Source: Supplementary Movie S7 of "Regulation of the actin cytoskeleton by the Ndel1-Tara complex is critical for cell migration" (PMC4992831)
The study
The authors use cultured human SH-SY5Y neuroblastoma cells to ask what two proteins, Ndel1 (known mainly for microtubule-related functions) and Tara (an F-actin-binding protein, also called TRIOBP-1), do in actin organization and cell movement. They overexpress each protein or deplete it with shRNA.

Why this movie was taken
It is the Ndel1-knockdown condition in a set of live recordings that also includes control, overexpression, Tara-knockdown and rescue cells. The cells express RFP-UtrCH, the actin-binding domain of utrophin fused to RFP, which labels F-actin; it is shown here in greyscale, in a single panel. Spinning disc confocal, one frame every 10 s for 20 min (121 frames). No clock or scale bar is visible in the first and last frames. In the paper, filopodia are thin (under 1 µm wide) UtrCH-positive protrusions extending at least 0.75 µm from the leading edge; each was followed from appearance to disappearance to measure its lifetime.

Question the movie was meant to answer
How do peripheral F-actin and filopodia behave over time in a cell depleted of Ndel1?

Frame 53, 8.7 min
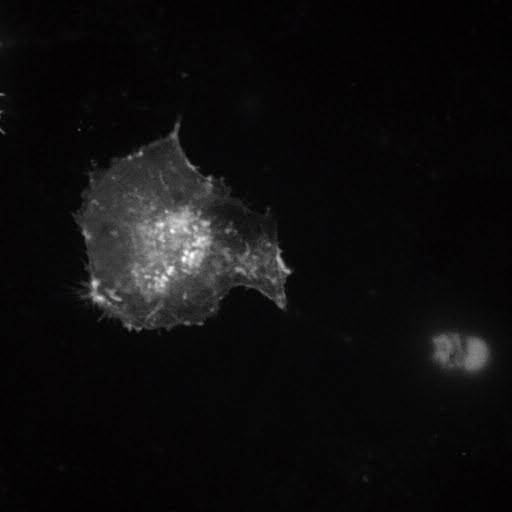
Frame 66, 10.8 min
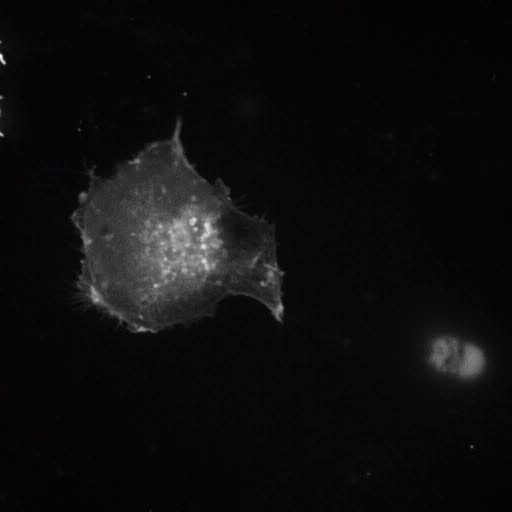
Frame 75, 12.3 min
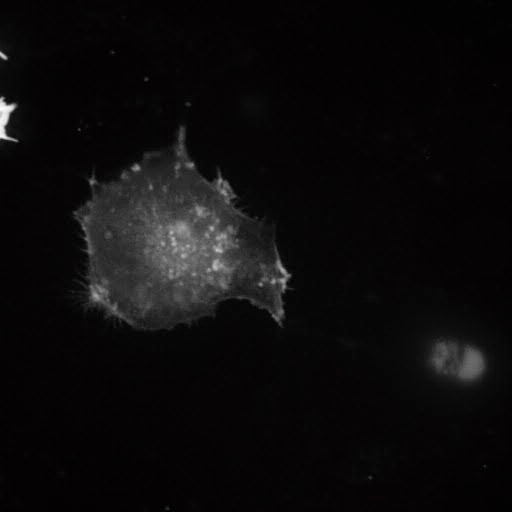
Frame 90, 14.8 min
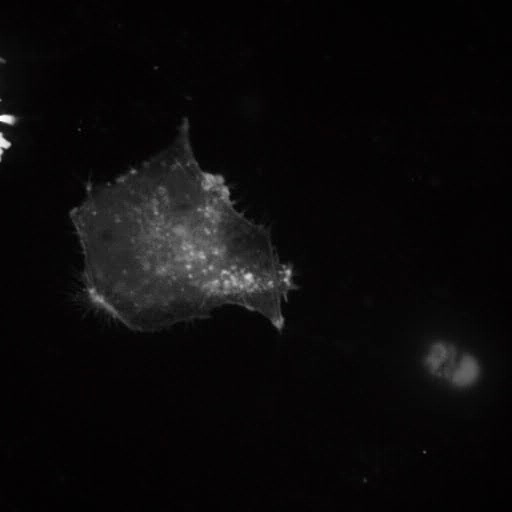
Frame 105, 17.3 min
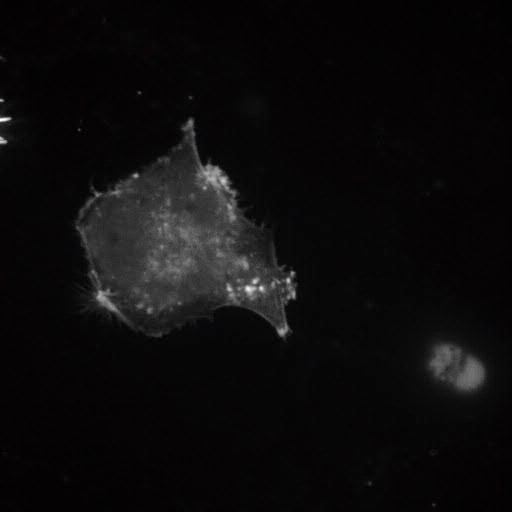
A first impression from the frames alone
Central puncta give way to two peripheral groups, each leading to an active protrusive edge. Seen: puncta line the lobe-facing side of the centre at 10.2-11.3 min and loosen by 12.0-12.5 min. Two groups then stand out. One becomes the dense trail ending at the spiky lobe tip (13.0-15.3 min). The other is a smaller cluster under the new upper-edge ruffle; it stays almost in place from about 12.0 to 14.2 min, until the ruffle's granular mesh spreads inward and meets it. The notes describe only the lobe group. Established: endosomes can deliver membrane and Rac regulators to protrusions, and Ndel1 works with Lis1 and dynein. Inference: vesicles may settle near sites of assembly or help to sustain them, or ruffles may produce puncta locally. Slow displacement and brightening in place argue against simple fast transport. The pairing could be chance in one cell.

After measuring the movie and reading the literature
Actin dots reappear near two active edges
In one cell lacking Ndel1, bright actin dots that filled the centre thin out while dots appear near two active edges; no dot could be followed from the centre to either edge, and at only one of the two edges did the dots come first.

A neuroblastoma cell depleted of Ndel1 fills its centre with bright F-actin dots. In the second half of the movie that mass thins, and dots gather in two outer places: along the base of a side lobe with a spiky tip, and beneath a new ruffle on the upper edge. The first reader asked whether the central dots, perhaps vesicles, move out and feed these edges. Markers and z-stacks that would settle this do not exist for this movie.

The redistribution is real in this one cell. As a share of total signal, the centre falls from 0.26 to 0.21 between frames 66 and 91, while the lobe trail rises from 0.03 to 0.08. An unattached body outside the cell and quiet cytoplasm dim together by 20-25% at frames 72-76, so a focus or lamp change makes the hand-off look more abrupt than it is.

'Each leading to' an edge fails at one of two sites. In the lobe, the tip is active first; a mesh appears behind it, covers the base and coarsens into dots. Tip half-rise is frame 74, trail half-rise 83. At the upper edge the cluster does precede the ruffle, although its position was then the corner of the enlarged central mass. The ruffle mesh later meets the cluster.

None of 288 tracks joins the centre to either group, and trail dots are first detected inside the lobe. Against this, central dots drift slowly lobeward in two of four windows after frame 60, and a sector test in this movie weakly favours inner dots leading (r 0.18). That lead is absent in control and reversed in the rescue. Matched dot and edge time courses do not beat surrogates, a low-power test, and a mismatched pair scores higher.

By eye, dots under active edges also occur in control, Tara-knockdown and rescue cells, three of three movies, so Ndel1 loss is not needed for them. The paper uses these movies for filopodia only; Figure S5, which shows this experiment, has no measure of puncta.

The best reading is mainly local actin assembly: ruffles spreading inward, plus a separate, slowly shifting zone of cytoplasmic foci. That is inference. Actin cycling on mitochondria (PMC5056443) is a serious rival for the central zone. Endosome positioning can drive protrusions elsewhere (PMC12227070), but this movie does not show it. What is left as new, an internal actin zone preceding a ruffle, rests on one site in one cell and is contradicted at the other.

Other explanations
1. Cycling cytoplasmic actin wave on an organelle population (e.g. mitochondria), about 18% as main cause; it may coexist. For: slow outward expansion of the central zone over frames 30-70, spots born in place, 14 min cycles known in other cells. Against: the zone's mean angle swings only between about -69 and -4 degrees and back, no full turn. No mitochondrial marker.
2. Vesicle delivery from centre to edges, about 10%. For: upper cluster precedes ruffle; sector r 0.18; slow lobeward drift of central spots in two windows. Against: 0 of 288 tracks complete the trip, lobe order reversed, pairing not above surrogates (low power).
3. Focus/illumination change making the apparent hand-off, about 15% as main cause. For: dimming at frames 72-76 of body and cell together. Against: uniform dimming cannot raise the lobe share 2.6-fold while the centre share falls, and the lobe rise continues to frame 91. A height-selective focus effect is not excluded.
4. Chance pairing: not excluded, and compatible with the reading above; two sites, one cell, p 0.20 and 0.55.

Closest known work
Nearest opened: PMC5056443 (passages read): actin assembles, disassembles and reassembles on successive mitochondrial groups, 14 min per cycle; HeLa, COS-7, keratinocytes also examined. Same: actin foci appear and fade in place. Differs: no mitochondrial label or complete cycle here.
PMC8355319 (passages read): macropinosomes form from colliding ruffles. Same: ruffle, then internal bodies. Differs: membrane/PI3K probes, 3D.
PMC12227070 (passages read): moving Rab25 endosomes to the periphery drives F-actin protrusions; the first reader's direction, shown by manipulation. Differs: marked vesicles, other cell line.
Abstracts only, not opened: PMC11076292 (interphase actin wave), PMC5481797 (dorsal ruffles as actin fronts), PMC5469940 (MYO6, endosome position and F-actin).
Left as new: only the co-occurrence of both patterns in one SH-SY5Y cell, and one cluster that preceded a ruffle (1 of 2 sites).

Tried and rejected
Transport along traceable paths: 0 of 288 tracks, with imposed-drift control; slow lobeward drift in two windows remains unexplained and faster carriers could be missed. Uniform dimming as the whole cause: rejected by whole-cell shares. Site-specific coupling: no support from surrogates, low power. Angular-sector test: weak, direction inconsistent between movies; the segmentation failed in the first rescue frame and its area jumped, so that value is weak. Full rotation of the bright zone: not seen. Saturation: at most 6 pixels at 255 per frame; no exactly duplicated neighbouring frames. Pixel size unknown, so no speeds in micrometres.

